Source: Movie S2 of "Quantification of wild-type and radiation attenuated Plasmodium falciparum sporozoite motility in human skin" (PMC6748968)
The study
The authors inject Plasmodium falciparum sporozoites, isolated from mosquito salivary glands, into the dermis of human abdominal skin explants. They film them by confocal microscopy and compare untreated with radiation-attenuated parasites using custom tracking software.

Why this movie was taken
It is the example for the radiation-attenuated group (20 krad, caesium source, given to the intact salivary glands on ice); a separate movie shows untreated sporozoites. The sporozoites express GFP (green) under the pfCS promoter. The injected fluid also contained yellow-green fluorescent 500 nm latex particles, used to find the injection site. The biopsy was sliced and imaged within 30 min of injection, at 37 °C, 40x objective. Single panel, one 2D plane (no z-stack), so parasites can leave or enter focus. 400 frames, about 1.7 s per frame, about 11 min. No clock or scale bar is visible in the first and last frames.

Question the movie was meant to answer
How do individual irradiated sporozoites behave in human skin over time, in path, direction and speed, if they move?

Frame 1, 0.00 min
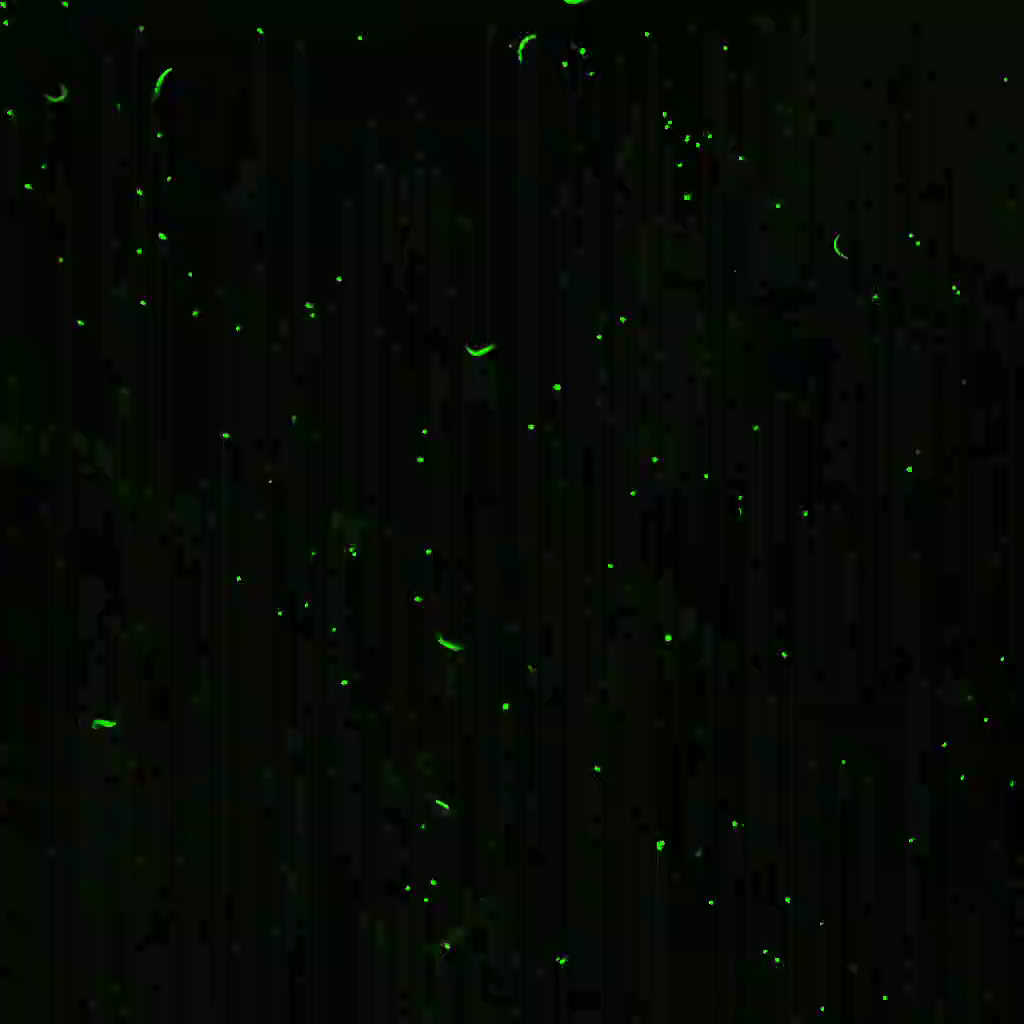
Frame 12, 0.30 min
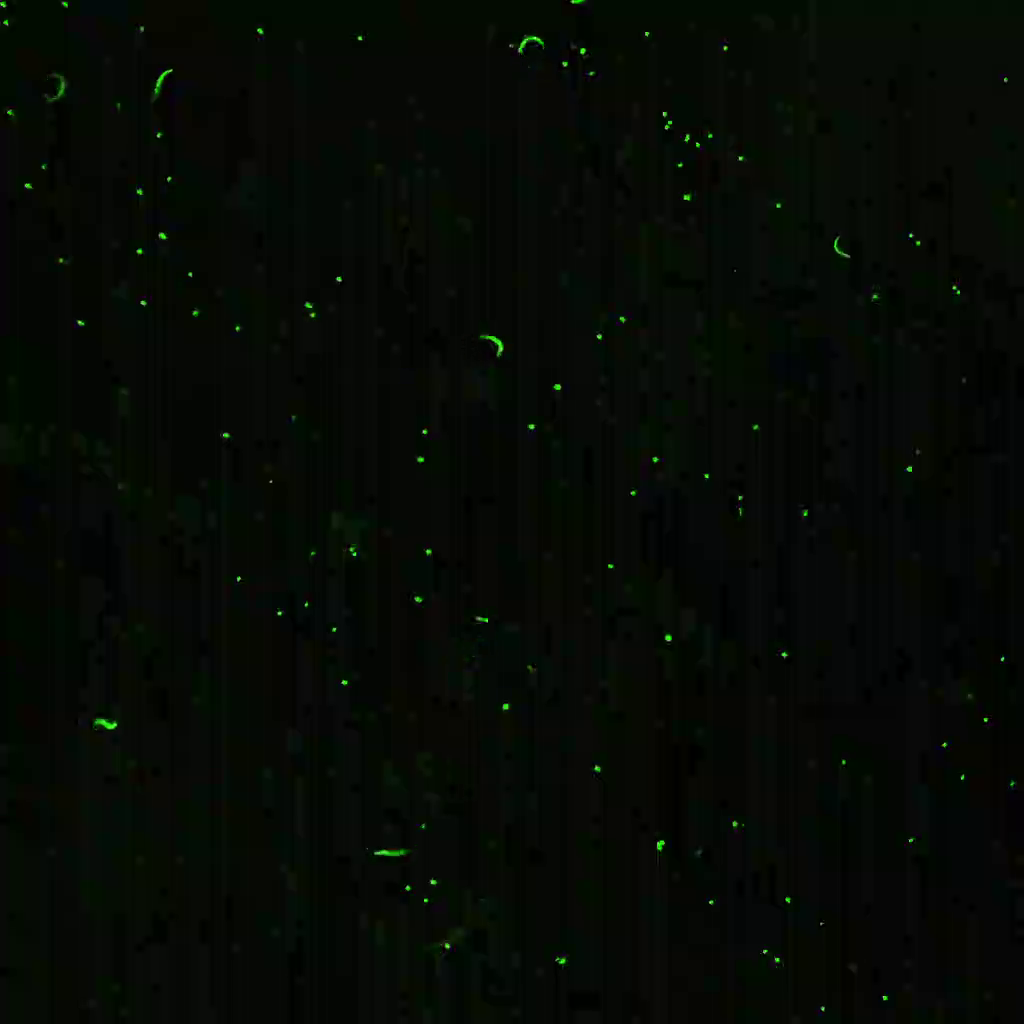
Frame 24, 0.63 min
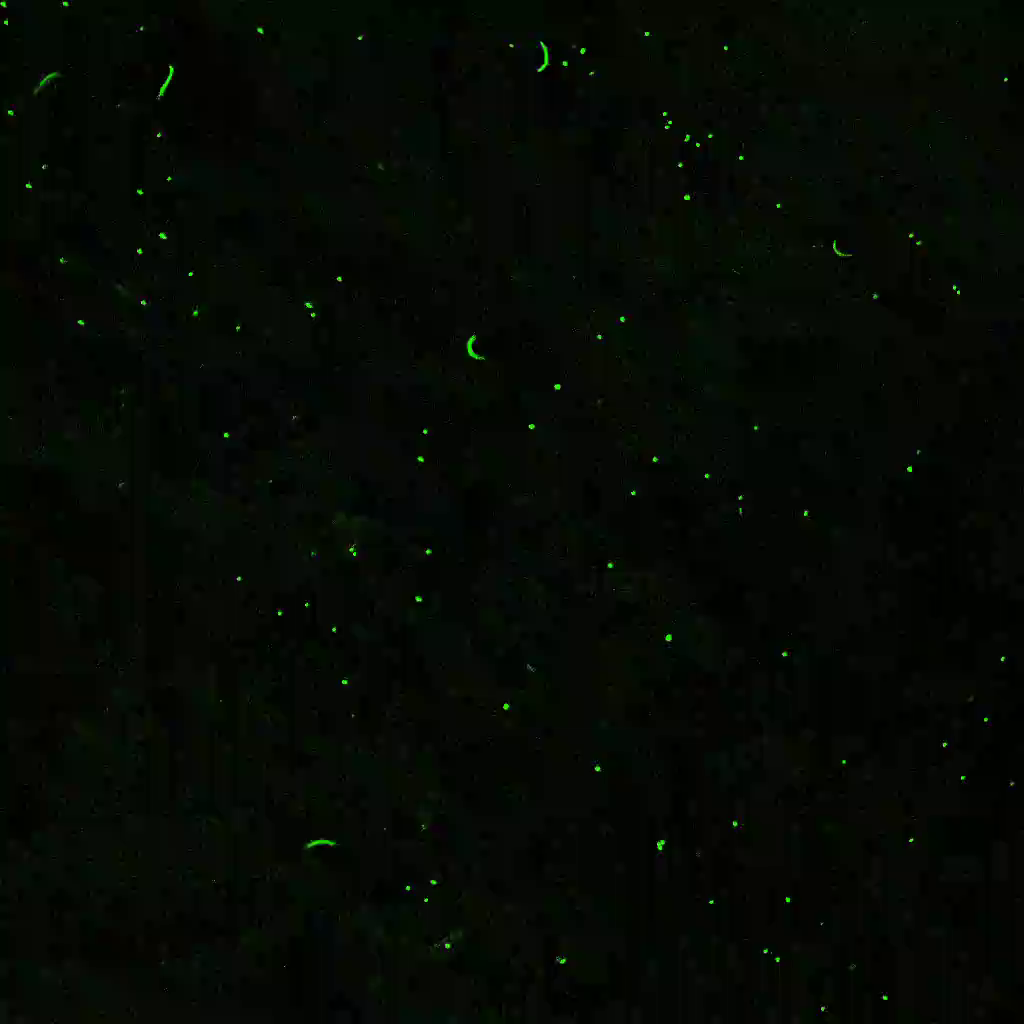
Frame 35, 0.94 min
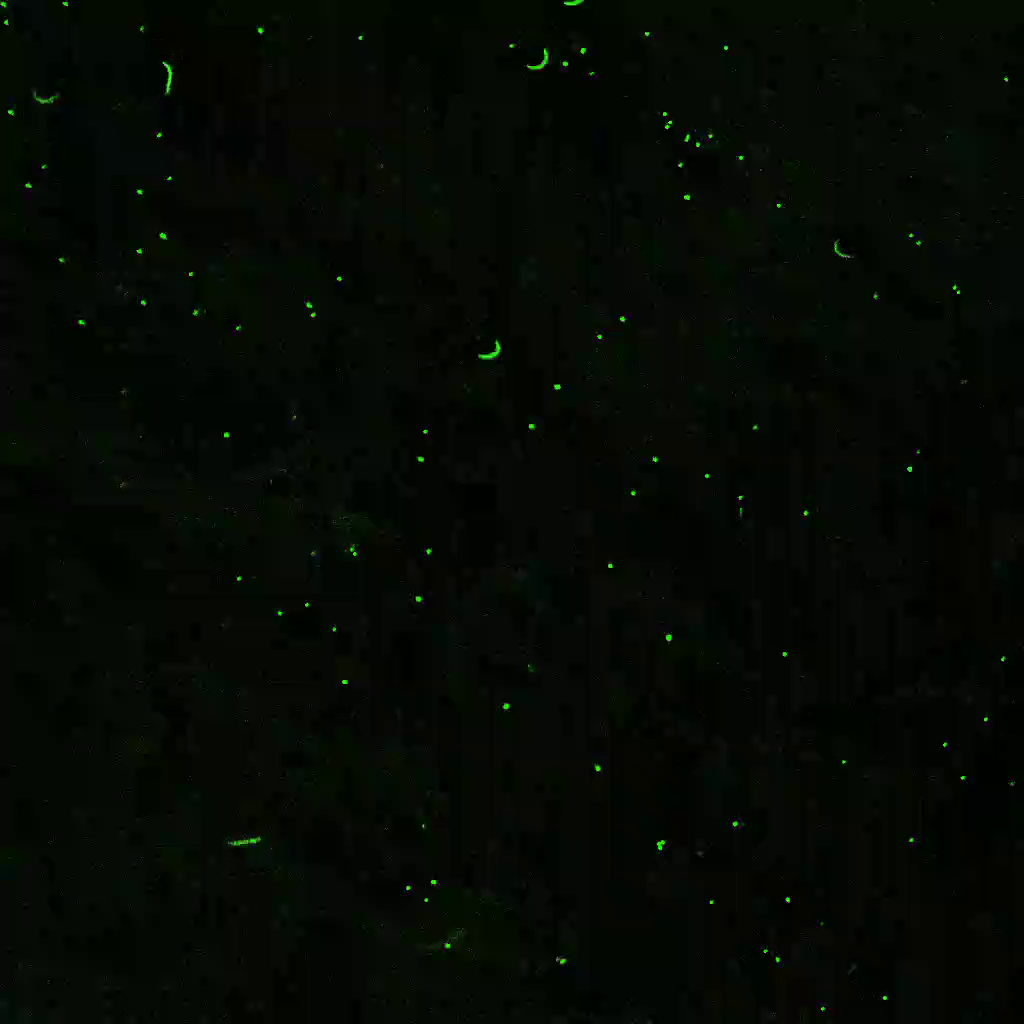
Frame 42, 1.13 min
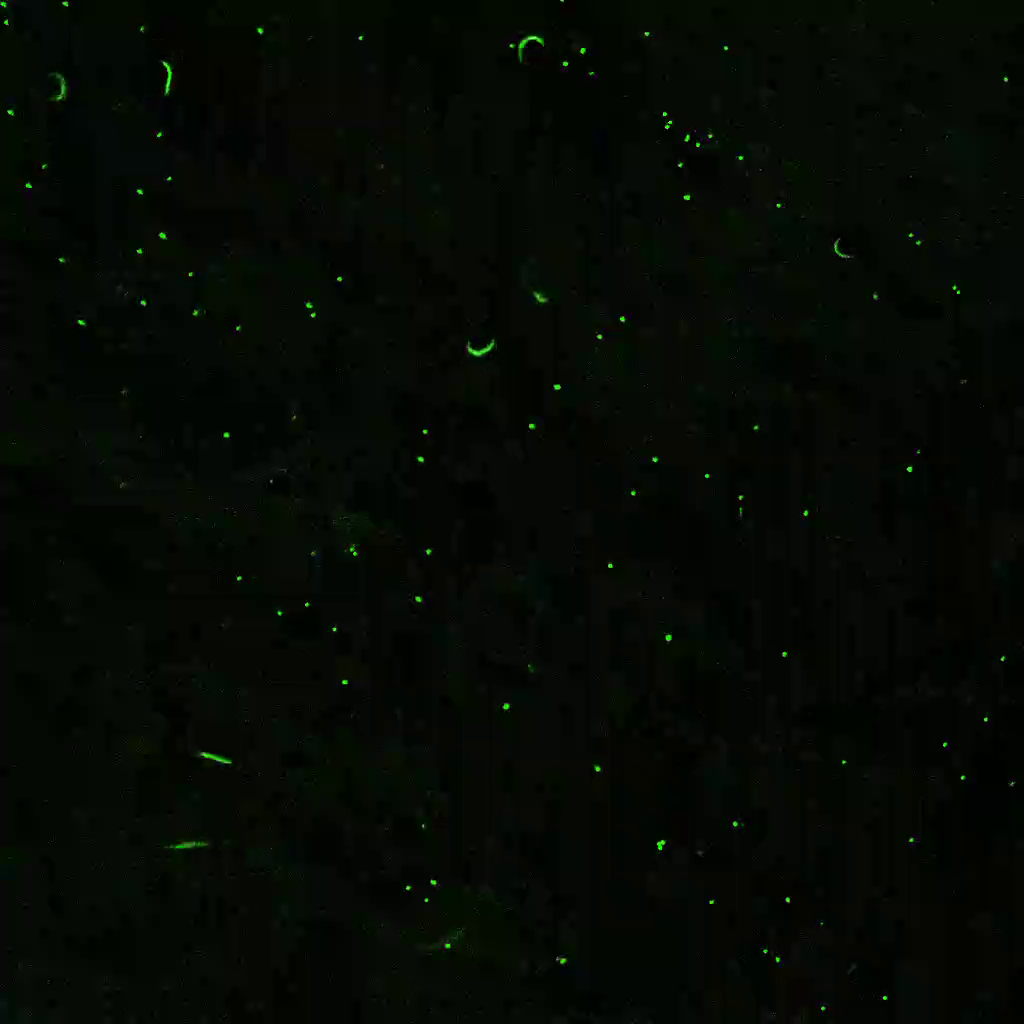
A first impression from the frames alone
The central orbit looks elliptical, and the parasite's apparent bend depends on where it is on the loop. Seen: in the close-ups the crescent is usually long and shallow at the top and bottom of its loop (0.00, 2.18, 4.41, 4.71, 9.10 min) and short and tightly hooked at the sides (3.45, 4.03, 5.95, 7.53 min). The area it sweeps looks wider than tall, by very roughly 1.4 to 1. At 8.16 min it is tight at the top, so the rule is not perfect. Inference: a circular orbit tilted out of the focal plane would give this pattern by foreshortening. So would a truly oval path around or inside an elongated matrix gap, with the body bending at the ends. If tilted, the true path is longer than it appears, which would explain part of its low apparent speed.

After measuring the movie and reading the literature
Circling malaria parasites bend along oval tracks
Three of three malaria parasites that kept circling in one movie of human skin follow oval loops and bend more at the loop's ends than along its sides in almost every lap, which a circle merely seen at an angle does not explain well.

A malaria sporozoite is a curved cell that often glides in circles on glass. The question was whether the central circler's oval outline is real, and whether it is only a circle seen at an angle.

What cannot be known here: there is no depth information and no labelled tissue, so neither tilt nor a guiding structure was seen directly.

What is seen: three of three analysed persistent circlers trace oval loops with differently pointing long axes. Each body is straighter on the sides than at the ends in 17 of 18, 28 of 29 and 31 of 31 laps. In the central parasite the fitted radius runs from about 10 to 15 px while length stays near 30-33 px. Beads are round, so pixel scale is not the cause. No persistent orbit was found in the other three movies, so irradiation cannot be credited.

Of the two readings offered, tilt alone fits poorly. A tilted circle must look equally bent on opposite sides. Opposite sides differ in all three parasites, also when matched by body direction and after ghosted frames are removed, although the central difference holds in only 12 of 16 laps. Identically traced model circles predict length changes of 4-13%; two of three parasites show none at the right phase. The upper-left parasite is the exception: in cleaner frames its length change of 7% (0.3-14%) is compatible with tilt, so some tilt there remains possible. Local curvature follows place more than body part, but explains only about a fifth to a quarter of the variation.

The best reading is therefore a genuinely non-circular loop that a flexible body bends along, perhaps with some tilt. That tissue sets the loop is inference. Tilt also would not explain the central parasite's slow laps. It moves at about half speed in one arc in 17 of 18 laps, though the excess time there is large in only 9 of 17; the cause is unknown and the arc was chosen after looking.

The source paper reports the persistent clockwise circling, plots apparently these tracks, includes an oval example and notes extra bending in sharp turns. It calls the tracks circular and does not measure shape against position. Environmental shaping of paths and strong curvature change in 3D are known. This is a new measured case of a known kind, from three cells in one field. A fast z-stack with collagen and vessel labels would decide.

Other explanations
1. Flat tilted circle alone: about 10%. For: it reproduces twice-per-lap bending; the central long semi-axis (about 4.0 µm) is near the natural body radius (4.3-4.8 µm from the paper's 0.21-0.23 per µm); upper-left length does not exclude it. Against: unequal flanks in 3 of 3, no predicted length change in 2 of 3, no clear dimming at two phases, though saturation weakens that check. Tilt would lengthen the central path only about 16% (my arithmetic), not enough for its roughly twofold lower turning rate.
2. Non-circular path plus tilt or a saddle round a small cylinder: about 20%, part of the 85%. Best candidate at upper left, where brightness also varies about 8%.
3. Intrinsic rhythm of bending or adhesion that happens to stay locked to direction: about 4%. Not directly tested; locking across 18-33 laps speaks against it.
4. Pixel scale, drift or compression: about 1%. Round beads, drift correction, different axes and survival after ghost filtering.

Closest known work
Nearest in mechanism: PMC12583564 (passages opened) states that sporozoites undergo dramatic curvature changes in 3D matrices and bend on contact with the environment. Differs: no repeated orbit in the passages read.
PMC3116815 (passages opened): obstacle arrays and mouse skin shape P. berghei paths, with circling round pillars. Differs: rodent parasite, no lap-by-lap body bend seen.
PMC4594146 (passages opened): P. berghei circling rises with time and follows vessel curvature. Differs: track, not body.
PMC8033530 (passages opened): P. falciparum circles vessels and takes constrained circular paths in human skin grafts. Differs: no oval test seen.
PMC8033522 (passages opened): helical paths in 3D gels, supporting an out-of-plane rival.
PMC12606807 (review passages opened): obstacle effects and stick-slip.
Left as new: the lap-by-lap measurement of body bend against place on persistent orbits of P. falciparum in human skin, and evidence against simple tilt. Only passages were read, so absence is not proven.

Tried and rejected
Non-square pixels. Drift. Tilted circle through the same tracer. Bias from the chosen orbit centre, removed by matching body direction. Ghost-frame filtering. My earlier wording that the central parasite pauses in every lap was withdrawn: slower in 17 of 18, clearly over-represented in 9 of 17. Slow zones at the other two orbits exist (upper left about 3 px/frame in one sector) but were not tested. First crop missed the parasite. The top orbit's all-frame ratio of 1.06 was set aside because it shifts late; frames 1-340 were used. Searches on collective curvature, stick-slip and oval paths found nothing closer.

